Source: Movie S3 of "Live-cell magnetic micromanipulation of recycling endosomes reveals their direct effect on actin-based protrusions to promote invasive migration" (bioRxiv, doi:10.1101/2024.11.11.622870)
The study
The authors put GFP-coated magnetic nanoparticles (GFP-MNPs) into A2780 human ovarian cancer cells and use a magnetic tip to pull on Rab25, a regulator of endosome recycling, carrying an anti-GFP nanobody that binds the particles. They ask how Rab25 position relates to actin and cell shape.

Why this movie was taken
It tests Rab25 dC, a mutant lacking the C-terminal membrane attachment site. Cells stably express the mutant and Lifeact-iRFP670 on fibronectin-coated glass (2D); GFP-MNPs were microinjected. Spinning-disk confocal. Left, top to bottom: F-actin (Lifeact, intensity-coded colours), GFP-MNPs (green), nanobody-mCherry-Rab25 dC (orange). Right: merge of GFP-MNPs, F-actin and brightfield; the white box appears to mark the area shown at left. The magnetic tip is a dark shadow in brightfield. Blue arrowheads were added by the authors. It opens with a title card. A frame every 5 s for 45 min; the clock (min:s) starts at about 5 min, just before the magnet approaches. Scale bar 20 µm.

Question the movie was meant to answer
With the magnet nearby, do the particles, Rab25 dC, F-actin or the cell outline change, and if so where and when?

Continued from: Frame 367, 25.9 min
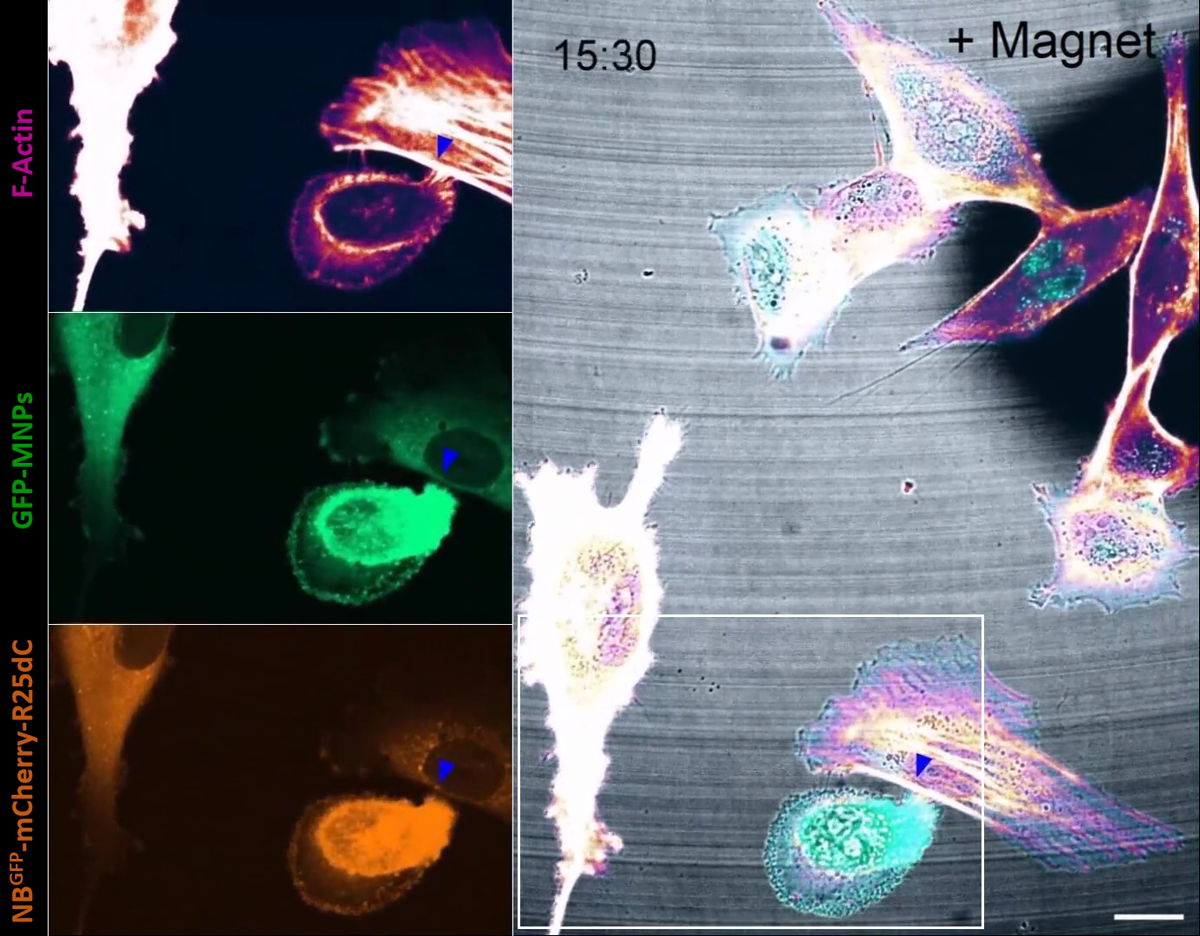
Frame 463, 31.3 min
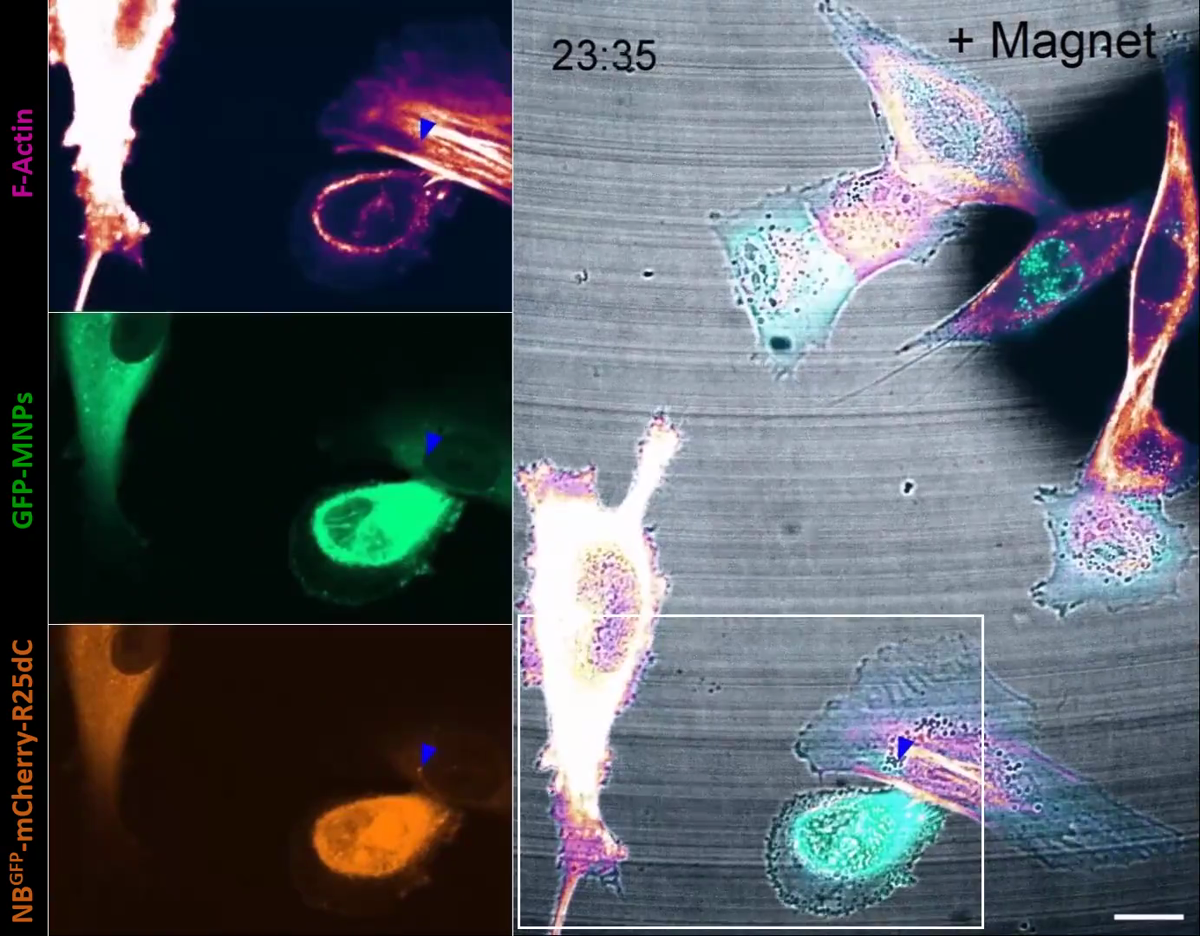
The injected cell keeps its cargo gathered toward the magnet while its facing side creeps toward the spread neighbour. The GFP-MNP cap persists beside a darker, probably nuclear region. Rab25 dC is also enriched there but looks more evenly spread through the cell body; display saturation may hide some of the difference, and some of the mutant may be unbound.

The stretch of edge facing the neighbour advances by about 2-3 µm, mostly after 19:00, and the neighbour's own margin also moves a little closer, so the gap between them narrows. This is seen although the focal plane seems to be rising, which should shrink the outline. Short actin bundles at the cap's outer margin are among the brightest actin in the cell at about 17:00-20:00, whereas the cap's interior stays actin-poor. Between about 18:15 and 22:10 this edge frays into short, particle-filled spikes; by 23:35 they are less distinct. Unstable ruffles or filopodia could explain this, as could particles pressing on a weak cortex or tension in the strands that still reach the neighbour.

The far lamella fades in all three signals, yet its brightfield outline holds, so it has not retracted. Because the neighbour's thin lamella fades too, focus has probably risen into the cell body, leaving the inner actin ring as its cortex in cross-section.

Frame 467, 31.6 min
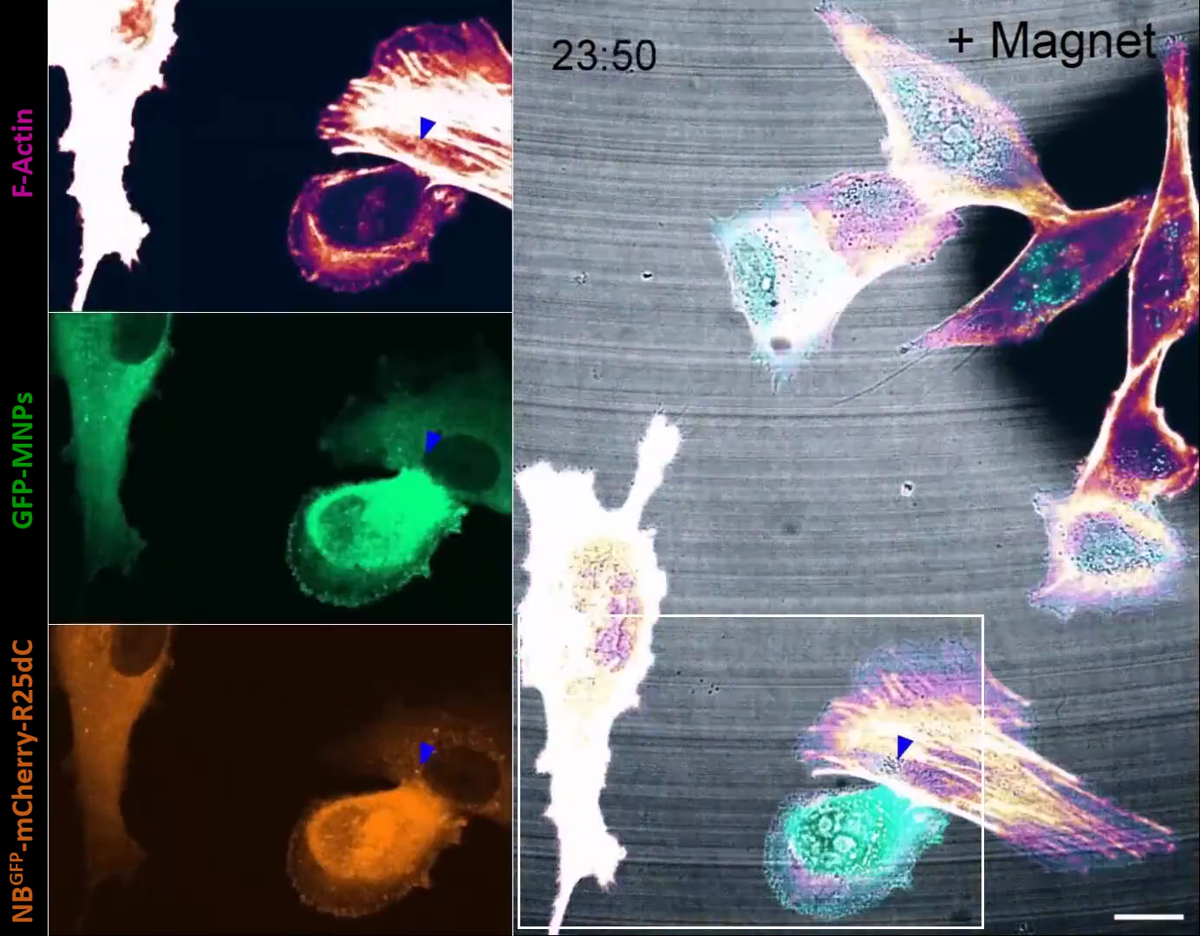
The injected cell still has its basal actin network and adherent lamella, with the cargo biased toward the magnet. At 23:50, F-actin reappears within one time step as a broad peripheral band and curved bundles, while the neighbour's stress fibres and lamella sharpen too. Polymerisation would not occur in several cells at once while brightfield outlines stay put, so the focal plane has evidently returned to the glass. This confirms the focus drift suspected earlier: bleaching was not the main cause of the far-side actin fading.

In this plane GFP-MNPs still form a dense cap, so their gathering is real, while the far lamella keeps dim signal and marginal puncta in both the particle and Rab25 dC channels. The cap now abuts the neighbour with no gap, several micrometres further out than this side of the cell lay at the glass before the cap formed. The facing edge has therefore moved, although the neighbour has also come closer.

F-actin forms its broadest band away from the cap; at the cap it is limited to short, bright spikes at the facing corner. Concentrated Rab25 dC has therefore not visibly built a broad lamellipodial actin front, although tight contact with the neighbour might hide one or limit outgrowth.

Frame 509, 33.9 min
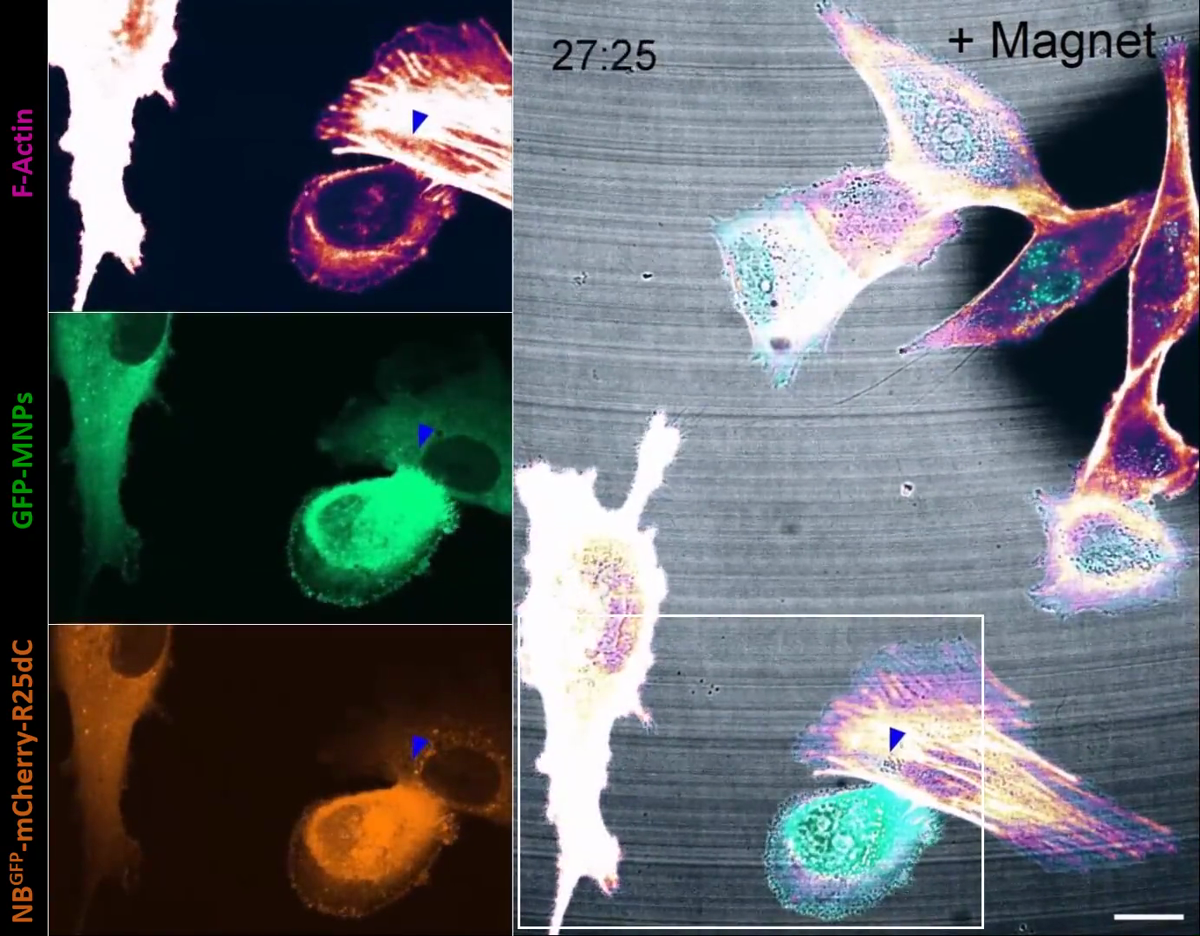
The injected cell holds a near-steady state over these three and a half minutes. With the tip stationary, the GFP-MNP cap stays dense beside the neighbour and Rab25 dC stays biased the same way, while both remain dim in the far lamella. Magnetic drift is probably balanced by crowding and confinement at the cortex.

The facing edge remodels without advancing. Its ragged spikes shorten into a rounder, finely fringed margin, where a few short actin bundles persist at the corner. Such turnover fits unstable filopodia or ruffles better than a growing lamellipodium. The cell's brightest actin remains the curved band on the side away from the cap, although this thins slightly, through modest remodelling or a small focus change.

Sustained enrichment of the mutant thus still fails to assemble an actin-rich front, but without full-length Rab25 under the same pull, this cannot be pinned on the lost membrane anchor.

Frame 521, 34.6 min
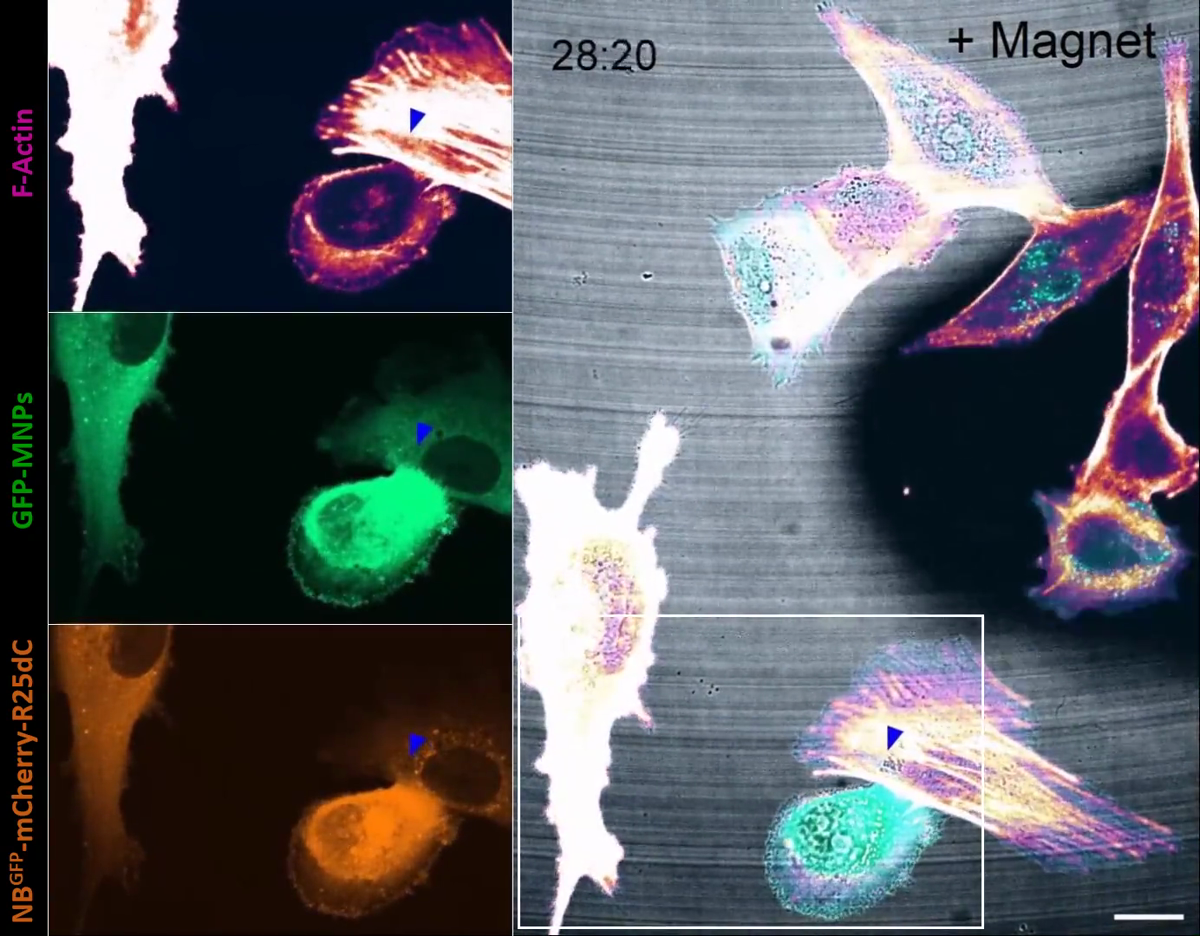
The injected cell holds its steady state while the load on it probably rises. In two steps, by 27:50 and again by 28:20, the tip comes several tens of micrometres closer, still on the side the cap faces, so the pull should strengthen without changing direction much. Yet the GFP-MNP cap neither visibly tightens nor advances, and Rab25 dC stays biased with it. Particles already packed at the cell margin have little room to move, and any still dispersed needed minutes to drift earlier, so 55 s is a short test.

F-actin does not answer the stronger pull either: the curved band away from the cap remains brightest, and the facing corner keeps only its short bundles. There is thus no immediate sign that added force on the cap pushes the cortex outward; the coming minutes will test that better.

The spindle-shaped cell, now wholly under the shadow, keeps its particle puncta clustered near its centre, perhaps trapped in organelles or aggregates.

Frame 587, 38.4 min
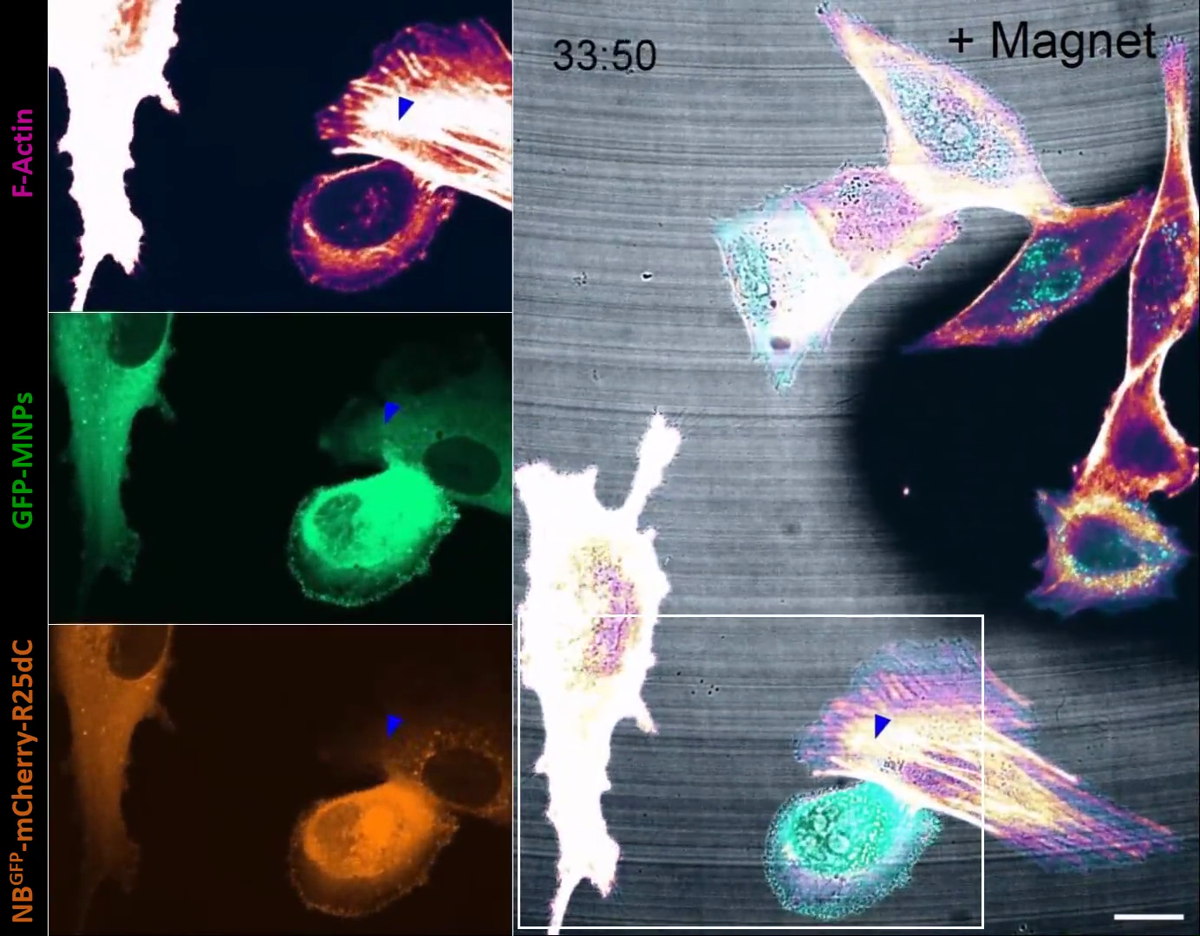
The injected cell now extends slightly where its cargo is gathered. With the tip held still, the GFP-MNP cap draws out a narrow point into the region occupied by the spread neighbour, mostly after about 31:05, and it lengthens by a few micrometres by 33:50. Rab25 dC follows only faintly. The cap also looks fuller, with the dark, probably nuclear, region more distinct on its far side, which fits slow particle packing, though a small focus shift could contribute.

This delayed creep could be particles pushing into a weak spot in the cortex, or a filopodium or tether filling with cytoplasm. Whether actin drives it is unclear, because the neighbour's saturated Lifeact signal hides the point; this also limits my earlier statements about sparse actin at that contact. Elsewhere F-actin keeps its strongest band away from the cap, and the overall outline holds. This is still a thin local extension, without a broad lamellipodium.

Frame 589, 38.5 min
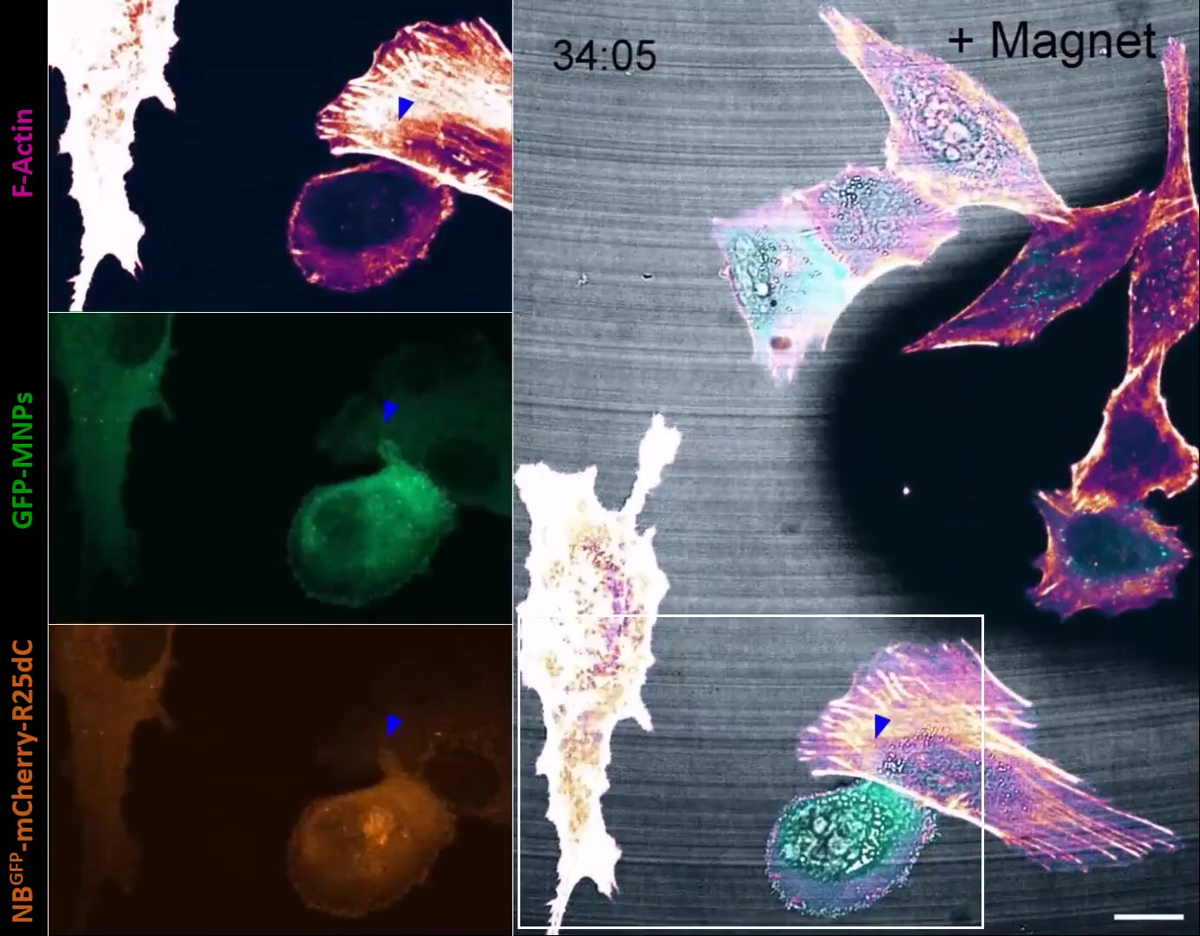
The injected cell has probably not changed much in these 15 s; a new focal plane gives a different view of its cargo. Particle and Rab25 dC signals dim in several cells at once, brightfield granules change contrast and the neighbour's stress fibres sharpen, so the loss of the curved actin band here is not reliable evidence of disassembly.

With less saturation, the GFP-MNPs peak at the magnet-facing corner and fill a blunt, finger-like process reaching into the neighbour's region. Its tip has not clearly advanced. Rab25 dC enters it faintly but is brightest in a compact patch beside the nucleus, where particles show no matching peak. Part of the mutant is therefore not distributed like the particles, perhaps as aggregates or bound through effectors to a juxtanuclear recycling compartment.

The neighbour's actin now resolves better, with no distinct actin concentration at the process, though overlap could hide a weak one. The fuller cap I noted at 33:50 was probably partly focus and saturation.

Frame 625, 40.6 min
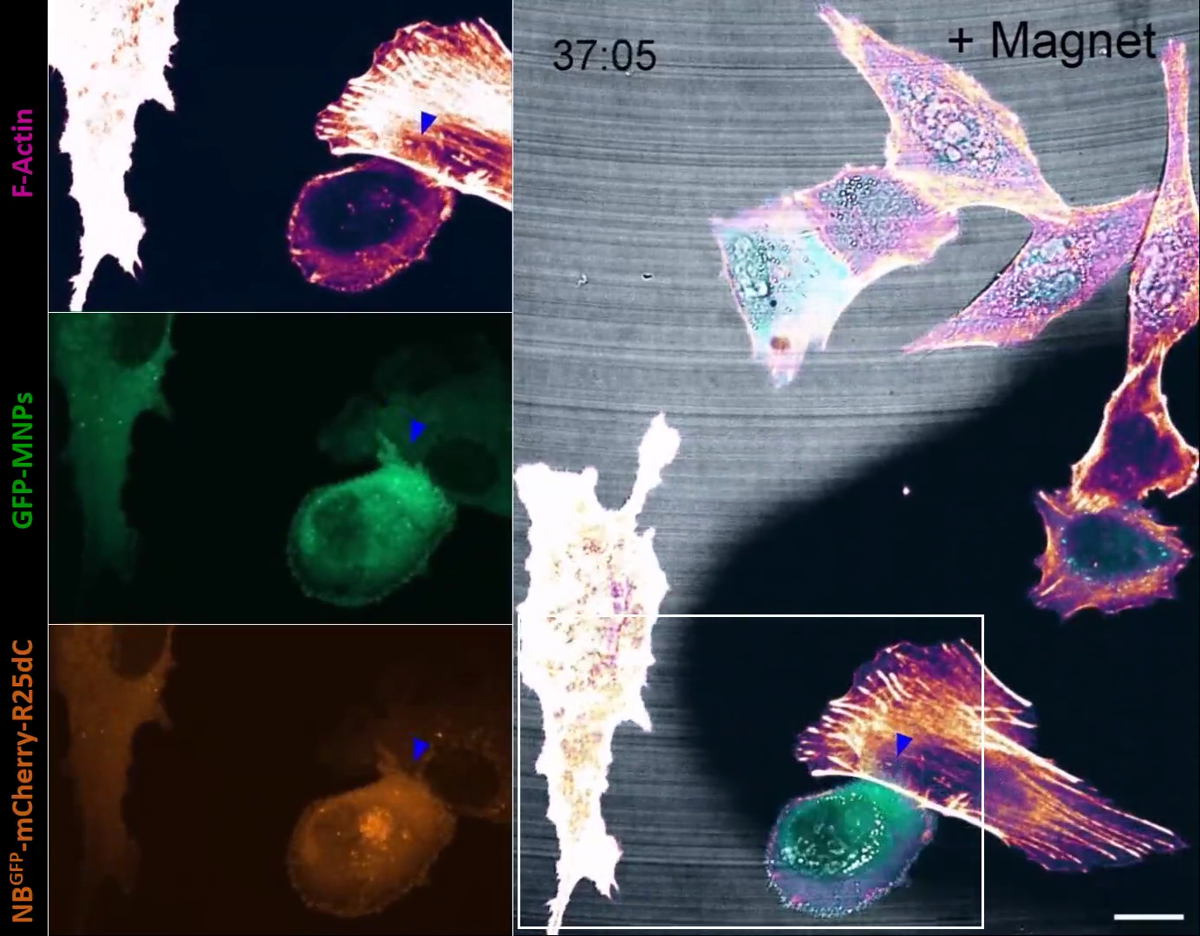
The injected cell extends and remodels its particle-filled process without building a clear actin-rich front. Over three minutes the process reaching into the neighbour's region lengthens by roughly 3 µm, and from about 36:40 its rounded end sharpens into a ragged point with short side spikes, with GFP-MNPs filling it and Rab25 dC faintly but more distinctly present. Its width changes little. Particles and cytoplasm probably push into a weakly supported margin or into filopodia; a similar frayed edge regressed earlier, so this one may not last.

The process lengthens as the tip approaches in steps, its shadow reaching the neighbour by about 35:10-35:30 and the injected cell's edge by about 36:40, although the cell is only partly darkened at 37:05. Stronger pull could contribute, but with the tip almost overhead its direction is uncertain.

F-actin remains a thin peripheral band, slightly patchier, with no distinct concentration at the process, although the neighbour's signal could still hide some. The compact juxtanuclear Rab25 dC patch stays put despite the changed load, supporting a pool that is not freely moved with the particles.

